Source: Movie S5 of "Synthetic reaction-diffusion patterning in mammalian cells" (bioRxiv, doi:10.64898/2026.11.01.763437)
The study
The authors build synthetic cell-to-cell signalling circuits in cultured human cells (AD-293 or U2OS derivatives; the text does not say which is used here) and image confluent layers over time. In Circuit 1, BMP4 signalling drives a BRE promoter that makes BMP4 and Activin; Activin signalling drives an ARE promoter that makes Smad6, an inhibitor of BMP4 signalling.

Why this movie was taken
It tests how tuning the two signalling arms affects the culture. It is a 5×5 montage of Circuit 1 cells. Columns: A83-01 (inhibits Activin signalling) at 0, 30, 60, 90, 120 nM, left to right. Rows: DMH1 (inhibits BMP4 signalling) at 0, 10, 20, 40, 60 nM, top to bottom. Green is H2B-fused mCitrine reporting ARE promoter activity; the BRE reporter (mCherry) is not shown. In the standard assay, Noggin, which holds the circuit off, is washed out before the start, and the medium contains TMP to stabilise the reporters and palbociclib to limit division. Images every 3 h, 0–60 h; clock printed in hours. Scale bar 1 mm.

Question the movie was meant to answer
How does ARE reporter signal change over time and space in each combination of inhibitor doses, and how do the conditions differ?

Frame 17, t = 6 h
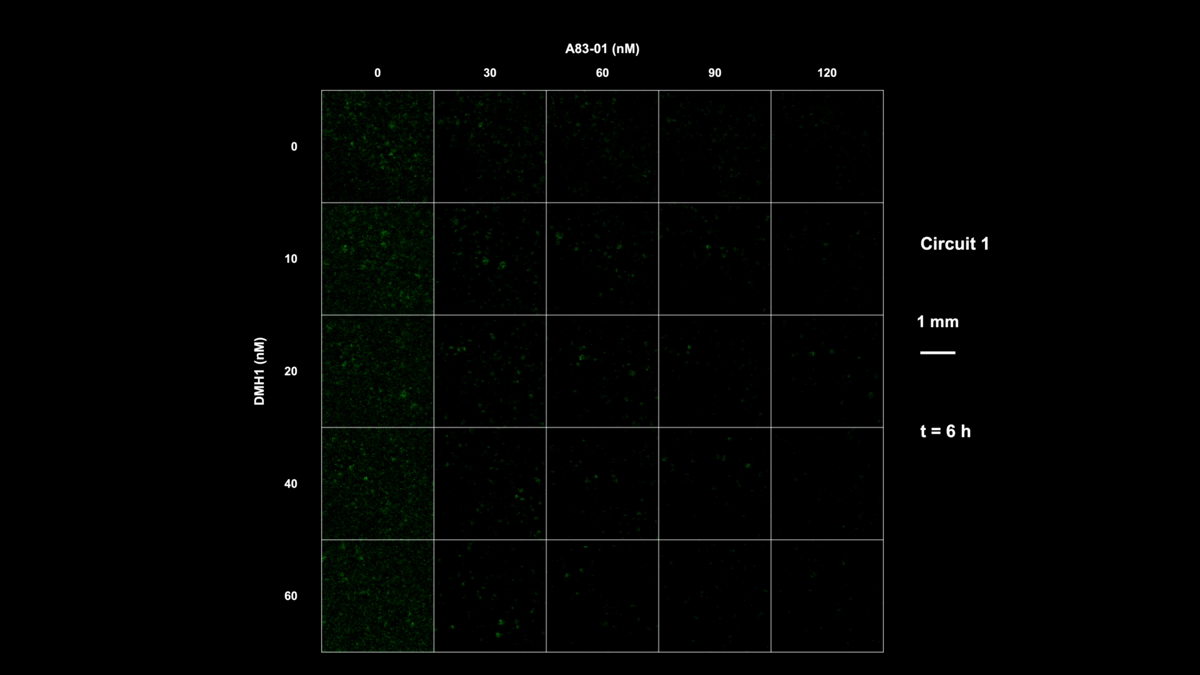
Each panel is a confluent layer of cells that talk through two secreted ligands. BMP4 signalling drives BRE to make more BMP4, a self-amplifying loop, and also Activin. Activin drives ARE to make Smad6, which restrains BMP4 signalling inside the receiving cell. Because both ligands can act on neighbours while Smad6 must first be made, activation could in principle spread or form foci before the brake catches up. DMH1 weakens the amplifier. A83-01 weakens the brake, but it also blocks the input to the mCitrine reporter, so a dark nucleus means little ARE activity, not necessarily little BMP4 signalling.

The layers were almost dark at 0 h, and by 6 h the circuit is in an early, low-output state, with no large organised domains. Without A83-01, weak ARE activity has appeared across the layer with brighter spots scattered in it, about equally at every DMH1 dose, including 60 nM. That suggests basal signalling through the Activin receptors, read out by a reporter now accumulating with TMP, that does not yet depend on BMP4 amplification. At 30 nM A83-01 this widespread signal is already largely lost, leaving isolated cells and small clusters, and at 120 nM almost none remain. The surviving bright cells probably reflect cell-to-cell differences in expression or local ligand. So far, A83-01 separates the conditions far more than DMH1.

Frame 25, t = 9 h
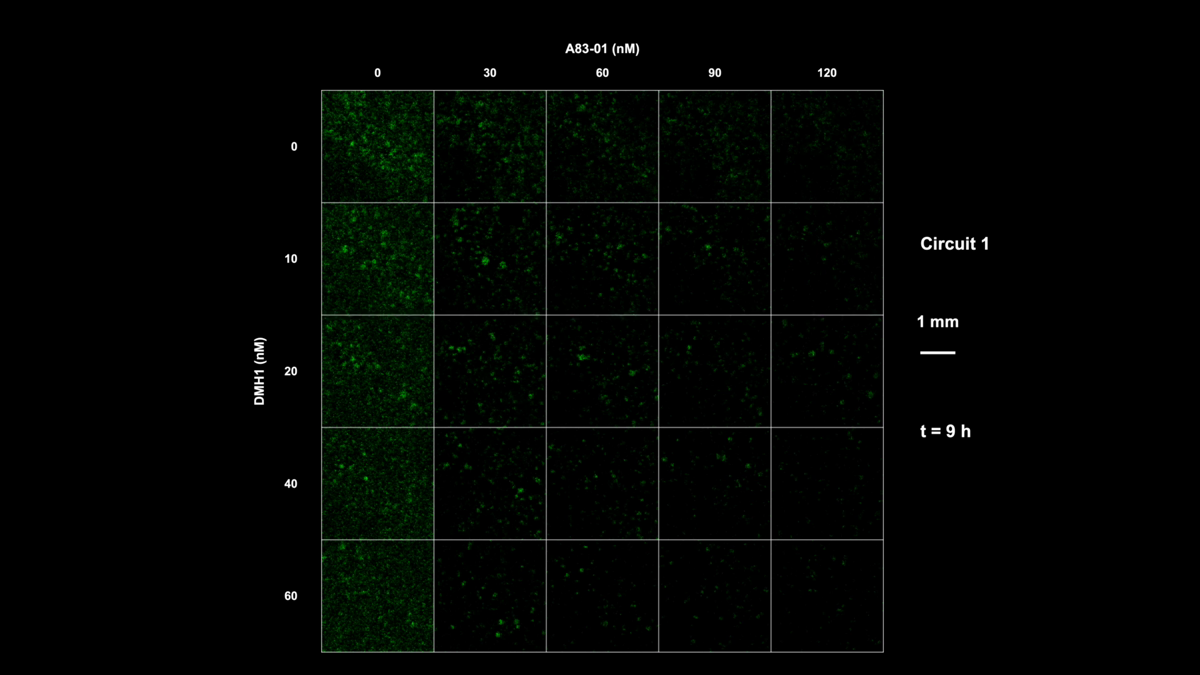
The circuit is starting to produce ARE output, and its dependence on BMP4 signalling is beginning to show. The ARE reporter rises in most conditions, most clearly without DMH1, where many previously dim cells light up and weak signal appears even at 120 nM A83-01. This fits BMP4 signalling driving BRE to make more Activin, enough to partly overcome the receptor block. At 40–60 nM DMH1 the gain is smaller and, with A83-01 present, largely confined to scattered cells. Because TMP stabilises the reporter, some of the rise could be accumulation at a steady promoter rate, but that alone would not readily explain the DMH1 dependence.

Cells and small clusters already bright at 6 h brighten in place while others appear between them, with no travelling front. Without DMH1 the response is patchy, leaving dim areas that may reflect local ligand or cell density. The widespread signal I called lost under A83-01 now looks partly weakened or delayed.

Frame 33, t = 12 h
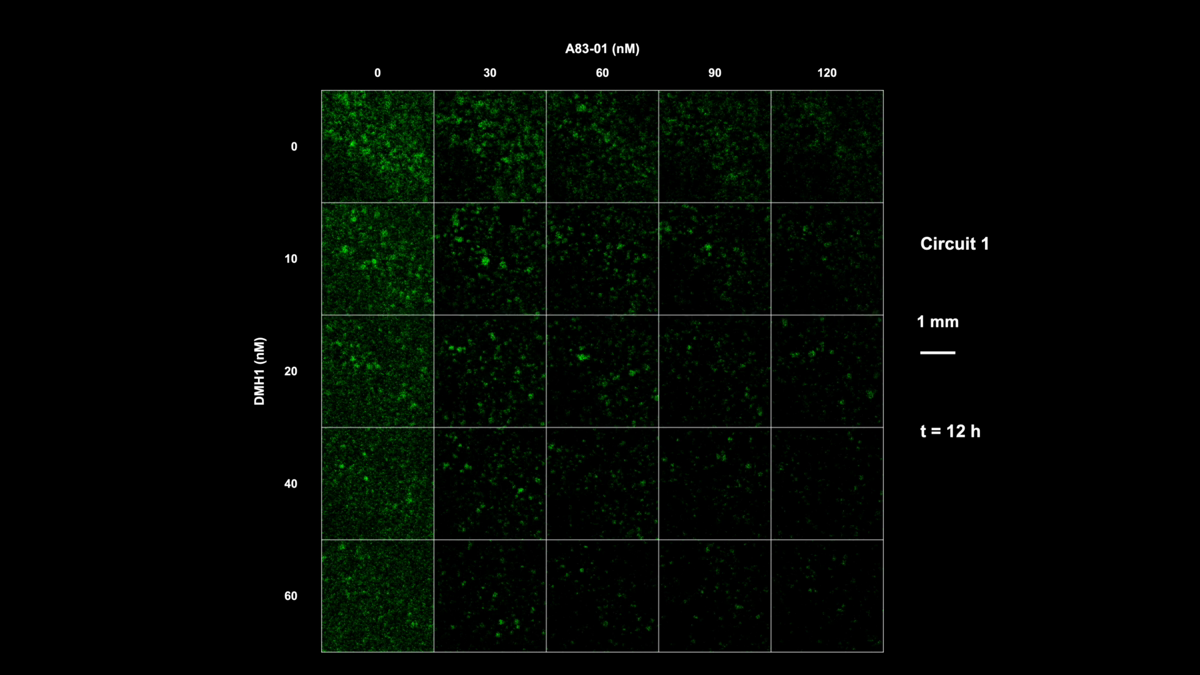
Positive feedback through BMP4 is probably now driving much of the new ARE output. The ARE reporter rises most without DMH1, across every A83-01 dose, and even at 120 nM a weak response now appears over part of the layer. At 10–20 nM DMH1 the gain is smaller, and at 40–60 nM with A83-01 present it is slight. This fits BRE-driven Activin building up until it partly offsets the receptor block. DMH1 now shapes the response strongly too, so the 6 h picture of A83-01 dominance no longer holds.

Without A83-01, the even, weak signal between the brighter clusters also rises, by about a third at 40–60 nM DMH1, and it differs little between DMH1 doses. An increase that nearly ignores the BMP4 inhibitor fits basal Activin-receptor signalling filling a stable reporter rather than amplification.

Bright clusters intensify where they were, and dim areas without DMH1 stay comparatively dim while cells elsewhere fill in, with no advancing front. Local differences in responsiveness or ligand probably set this pattern. No Smad6 braking is evident, but a stabilised reporter would hide a recent fall in promoter activity.

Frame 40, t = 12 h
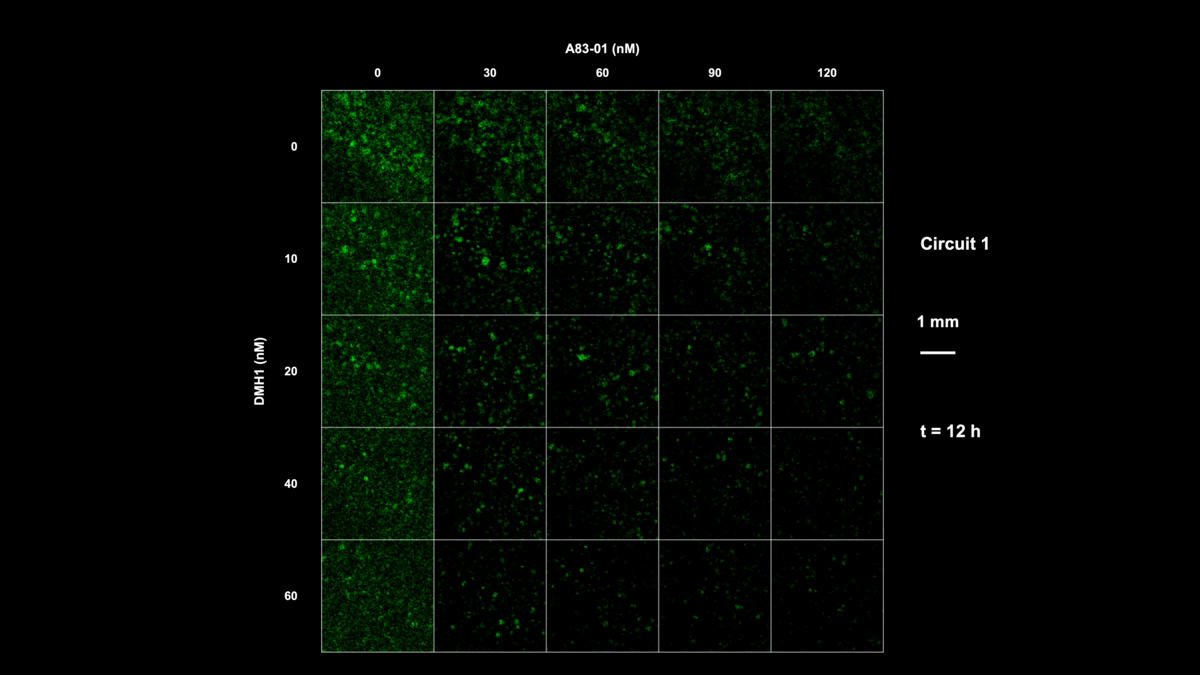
The circuit shows no further biological step here: the clock still reads 12 h, and the same cells and clusters keep the same ARE reporter signal under every inhibitor combination. This is the same imaging time point held on screen, so the lack of change doesn't mean that Activin signalling has reached a plateau or that Smad6 has begun to restrain BMP4 signalling. The dose pattern described at 12 h stands, and only the next 3 h image can show whether ARE output keeps climbing.

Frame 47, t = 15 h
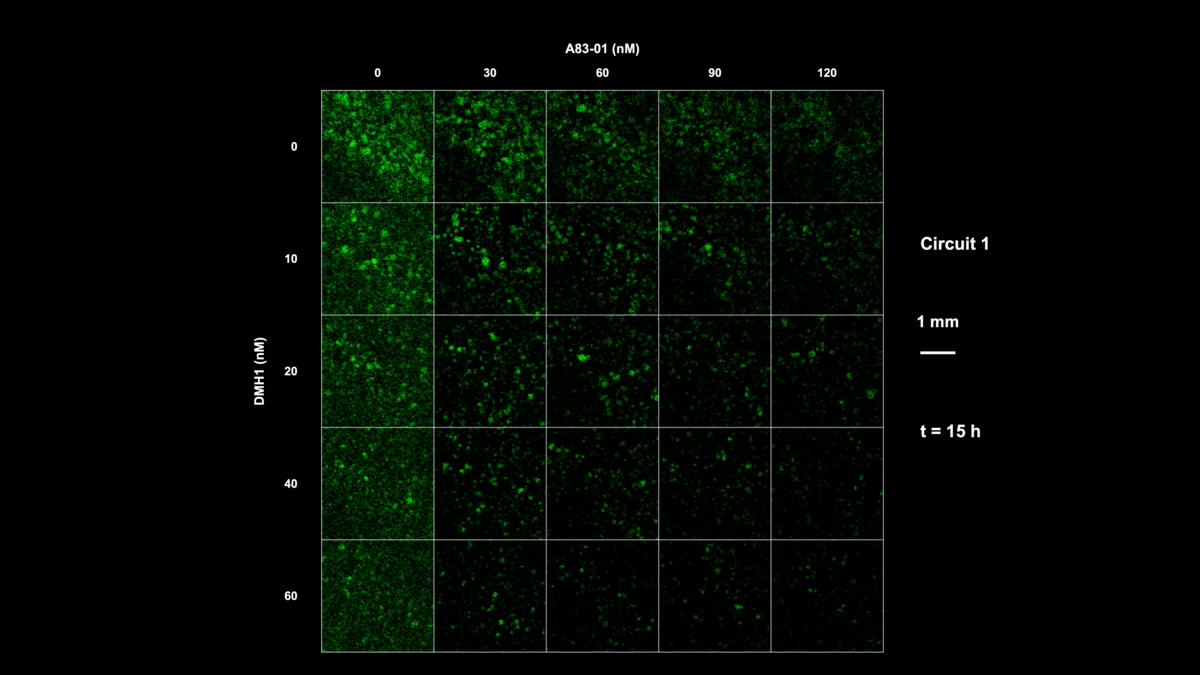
The circuit keeps building ARE output at about the pace of the previous 3 h, mostly strengthening the pattern already present. The reporter gains most where BMP4 signalling is uninhibited or only lightly inhibited: without DMH1 it rises at every A83-01 dose, including weakly at 120 nM, and at 10 nM DMH1 the clusters at 30 and 90 nM A83-01 intensify. At 40–60 nM DMH1 with A83-01 present the gain is small and held in scattered clusters. This fits Activin accumulating mainly where the BMP4 loop can amplify, with A83-01 scaling how much of it cells can read. Without A83-01, the weak signal between clusters also still climbs at every DMH1 dose, so basal ARE drive continues beneath the amplified part.

Responding cells brighten in place, and the dim areas without DMH1 keep roughly the same borders, so there is still no sign of ligand recruiting cells at an advancing edge. Persistent differences in circuit expression, cell density or local ligand probably fix who responds.

The unslowed gain gives no sign yet that Smad6 is restraining BMP4 signalling, although steady production of a stable reporter could hide early braking, and without the BRE channel these can't be separated.

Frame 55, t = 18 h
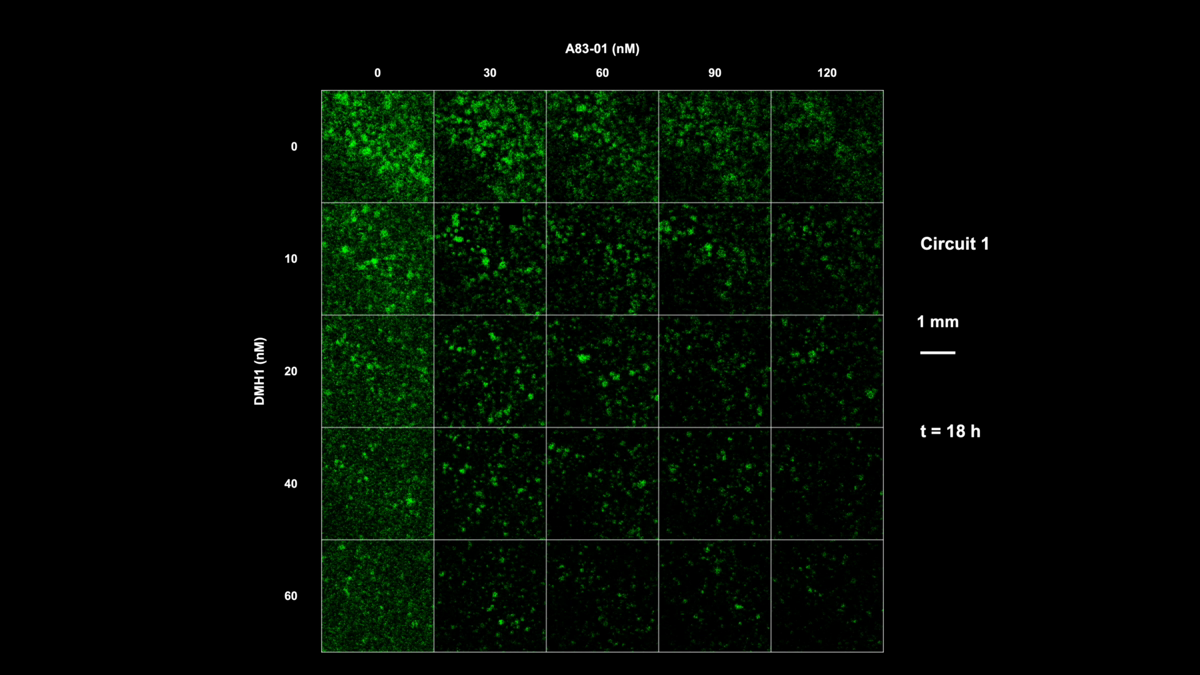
The BMP4 loop is still feeding ARE output, and the gain remains largest where that loop is least inhibited. Without DMH1, reporter rises again at every A83-01 dose. At 120 nM, weakly responding cells now form distinct patches beside a dim area, so Activin is probably still accumulating against the receptor block. At 10–20 nM DMH1 with A83-01 present, existing clusters strengthen and more weak cells become visible; at 60 nM DMH1 the gain is small.

The responding patches gain contrast largely in place. Their edges don't clearly advance, which still favours local differences in responsiveness or ligand over a travelling signal.

Without A83-01, cells at 10–60 nM DMH1 still gain, but by less than in the previous 3 h, both in the clusters and in the weak signal around them. An intact Activin–Smad6 brake acting on a weakened BMP4 loop could slow them first, but a stable reporter approaching the level where its loss matches its production would do the same. Rising ARE output elsewhere doesn't rule out braking, since ARE itself drives Smad6.

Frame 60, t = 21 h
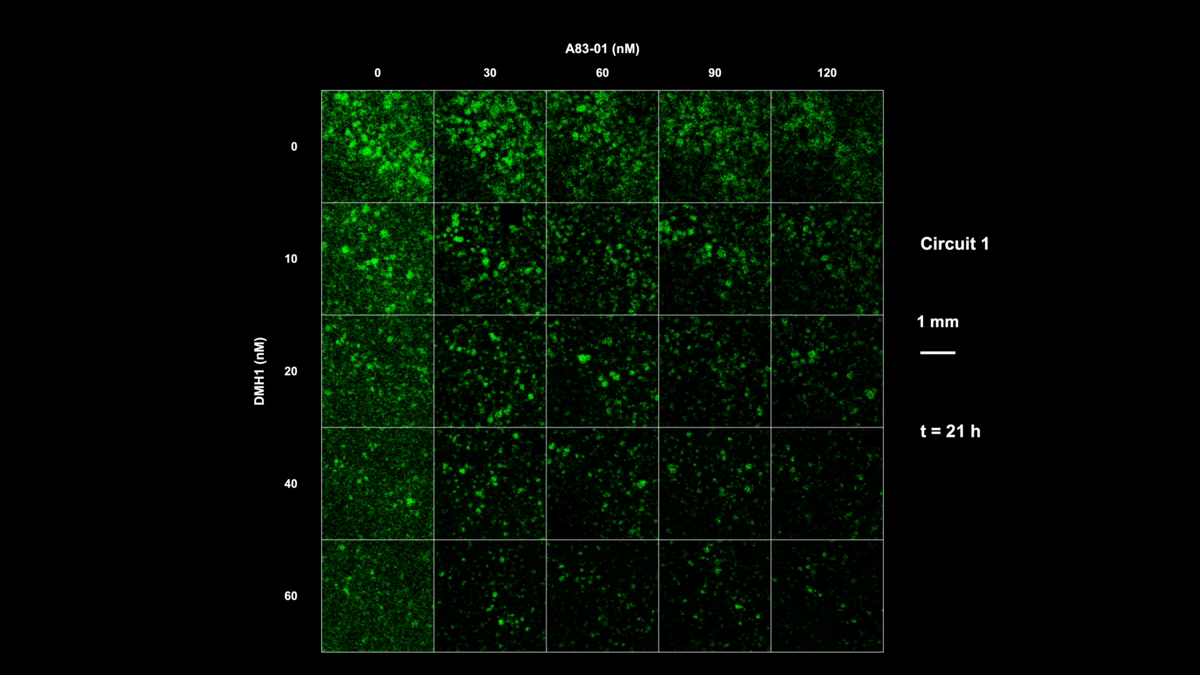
The circuit now moves at different speeds depending on the Activin block. Without DMH1, cells at 90 and 120 nM A83-01 gain ARE reporter at least as fast as before, and at 120 nM the weak patches stand out more from the dim area between them. At 10–20 nM DMH1 with A83-01 present, clusters brighten in place and a few more faint cells appear, so local amplification probably continues there without recruiting cells at an advancing edge.

Without A83-01, the layers still brighten but more slowly than in the previous step, and the widespread weak signal nears a plateau at 20–60 nM DMH1 while the brighter clusters go on rising. ARE production between clusters is probably close to balancing reporter loss. That would fit Smad6 beginning to restrain a DMH1-weakened loop where A83-01 doesn't interfere, but basal signalling that has simply reached its steady level would look the same, so this only tentatively supports braking.

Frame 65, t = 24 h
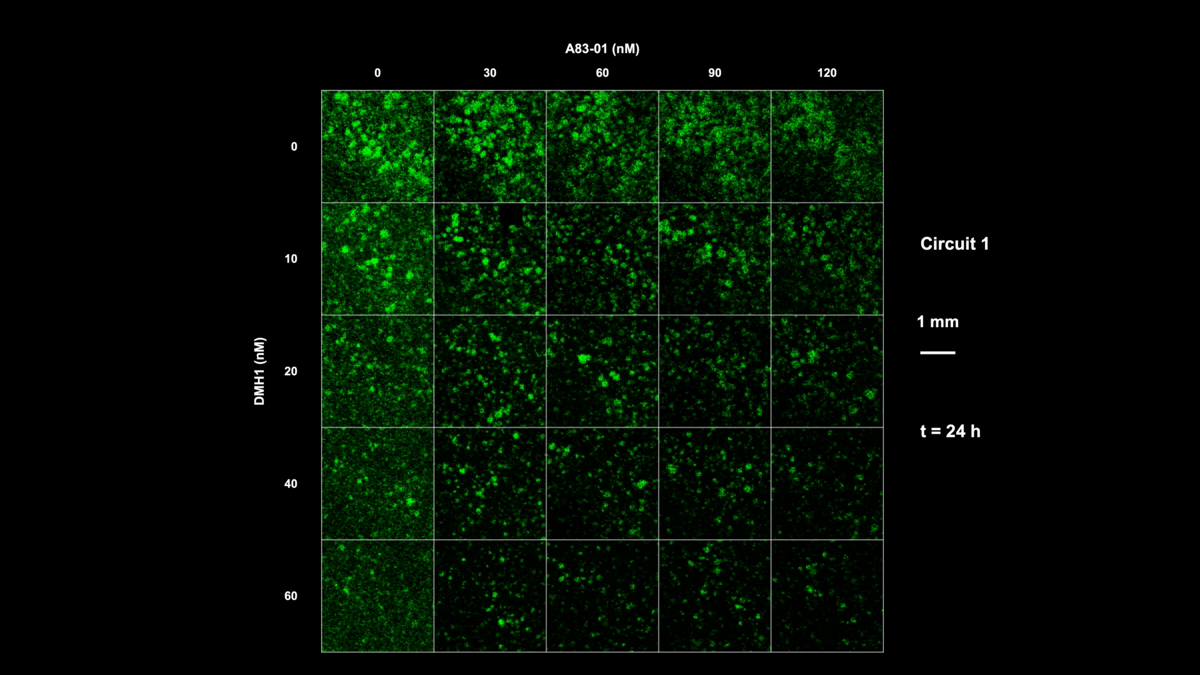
The circuit now seems to be diverging according to whether its Activin–Smad6 brake is intact. With A83-01 present and no DMH1, cells keep gaining ARE reporter at 30–120 nM, and at 10 nM DMH1 the relative gain is clearest at 90–120 nM A83-01, where weak cells between the clusters become easier to see. Without A83-01, the widespread weak signal has levelled off at 20–60 nM DMH1, and even the uninhibited layer stops rising and perhaps dims slightly between its bright clusters.

A likely explanation is that A83-01 limits Smad6, so the BMP4 loop runs longer and its Activin keeps building against the receptor block, while unblocked cells make enough Smad6 to restrain it. Slower accumulation alone could also make blocked cells peak later, and the BRE reporter would be needed to decide.

Patch borders hold, including the dim areas at 90 and 120 nM A83-01 without DMH1, so there is still no advancing front.

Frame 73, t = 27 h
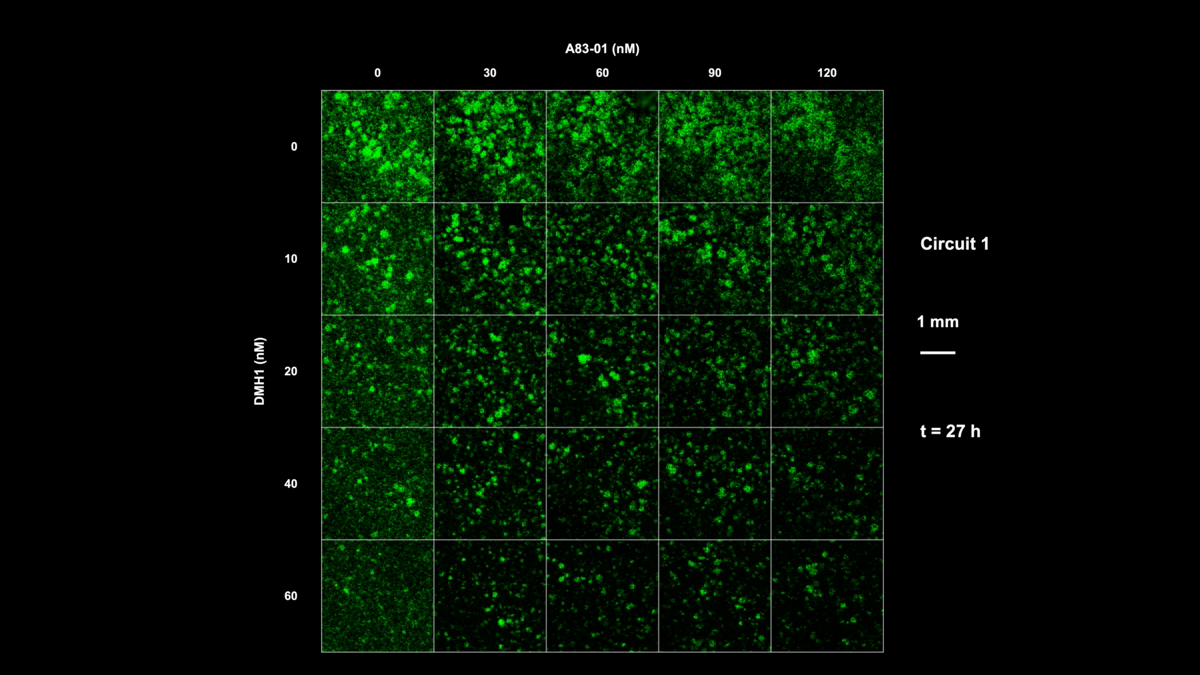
The BMP4 loop is still raising ARE output, and the gain now reaches further into the partly inhibited conditions. With A83-01 present, cells brighten without DMH1 and also at 10–20 nM DMH1, most noticeably at 90–120 nM A83-01, where weak cells between the clusters fill in. At 40–60 nM DMH1 the gain is small in absolute terms, but at 90–120 nM A83-01 the clusters brighten by a third or more. A weakened loop with its Smad6 brake partly blocked probably amplifies slowly, so Activin takes longer to overcome A83-01.

Without A83-01, the widespread weak signal at 40–60 nM DMH1 stays flat or thins a little, so the rise elsewhere isn't simply a brighter image. However, the uninhibited layer brightens again, so its stall at 24 h was not the start of a sustained decline, which weakens the case that Smad6 had already shut that loop down.

The dim areas at 90 and 120 nM A83-01 without DMH1 persist. Foci keep their centres, but at 20–40 nM DMH1 with 90–120 nM A83-01 they are becoming slightly wider, so ligand may be starting to recruit the nearest neighbours there.

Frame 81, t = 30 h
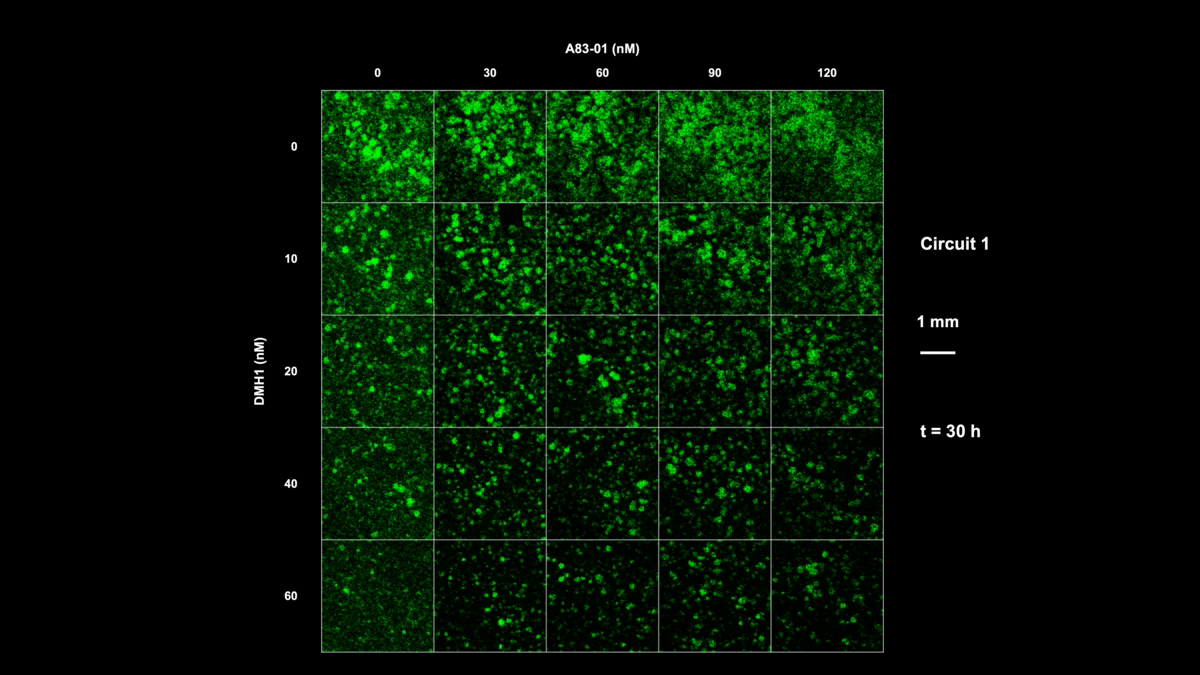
The BMP4 loop is still building ARE output, with the clearest gain now where the Activin arm is most blocked. Without DMH1, cells at 90 and 120 nM A83-01 brighten as continuous patches, and faint cells emerge inside the dim areas beside them. A similar weak fill-in appears between clusters at 10 nM DMH1 with 90–120 nM A83-01. The dim areas therefore seem to hold slow or weak responders rather than cells unable to respond. Their faint signal appears diffusely while patch borders stay put, so locally slow amplification or ligand already spread through the layer fits better than an advancing front. At 20–40 nM DMH1 with 90–120 nM A83-01 the foci continue to widen slightly as they brighten, so recruitment of close neighbours may add to this.

Without A83-01, the bright clusters persist, and the weak signal around them thins slightly at 60 nM DMH1, is nearly flat at 10–40 nM, and still gains a little without DMH1. This opposite trend fits an intact Smad6 brake limiting a DMH1-weakened loop first, while A83-01 relieves that brake. Loss of older reporter could look the same.

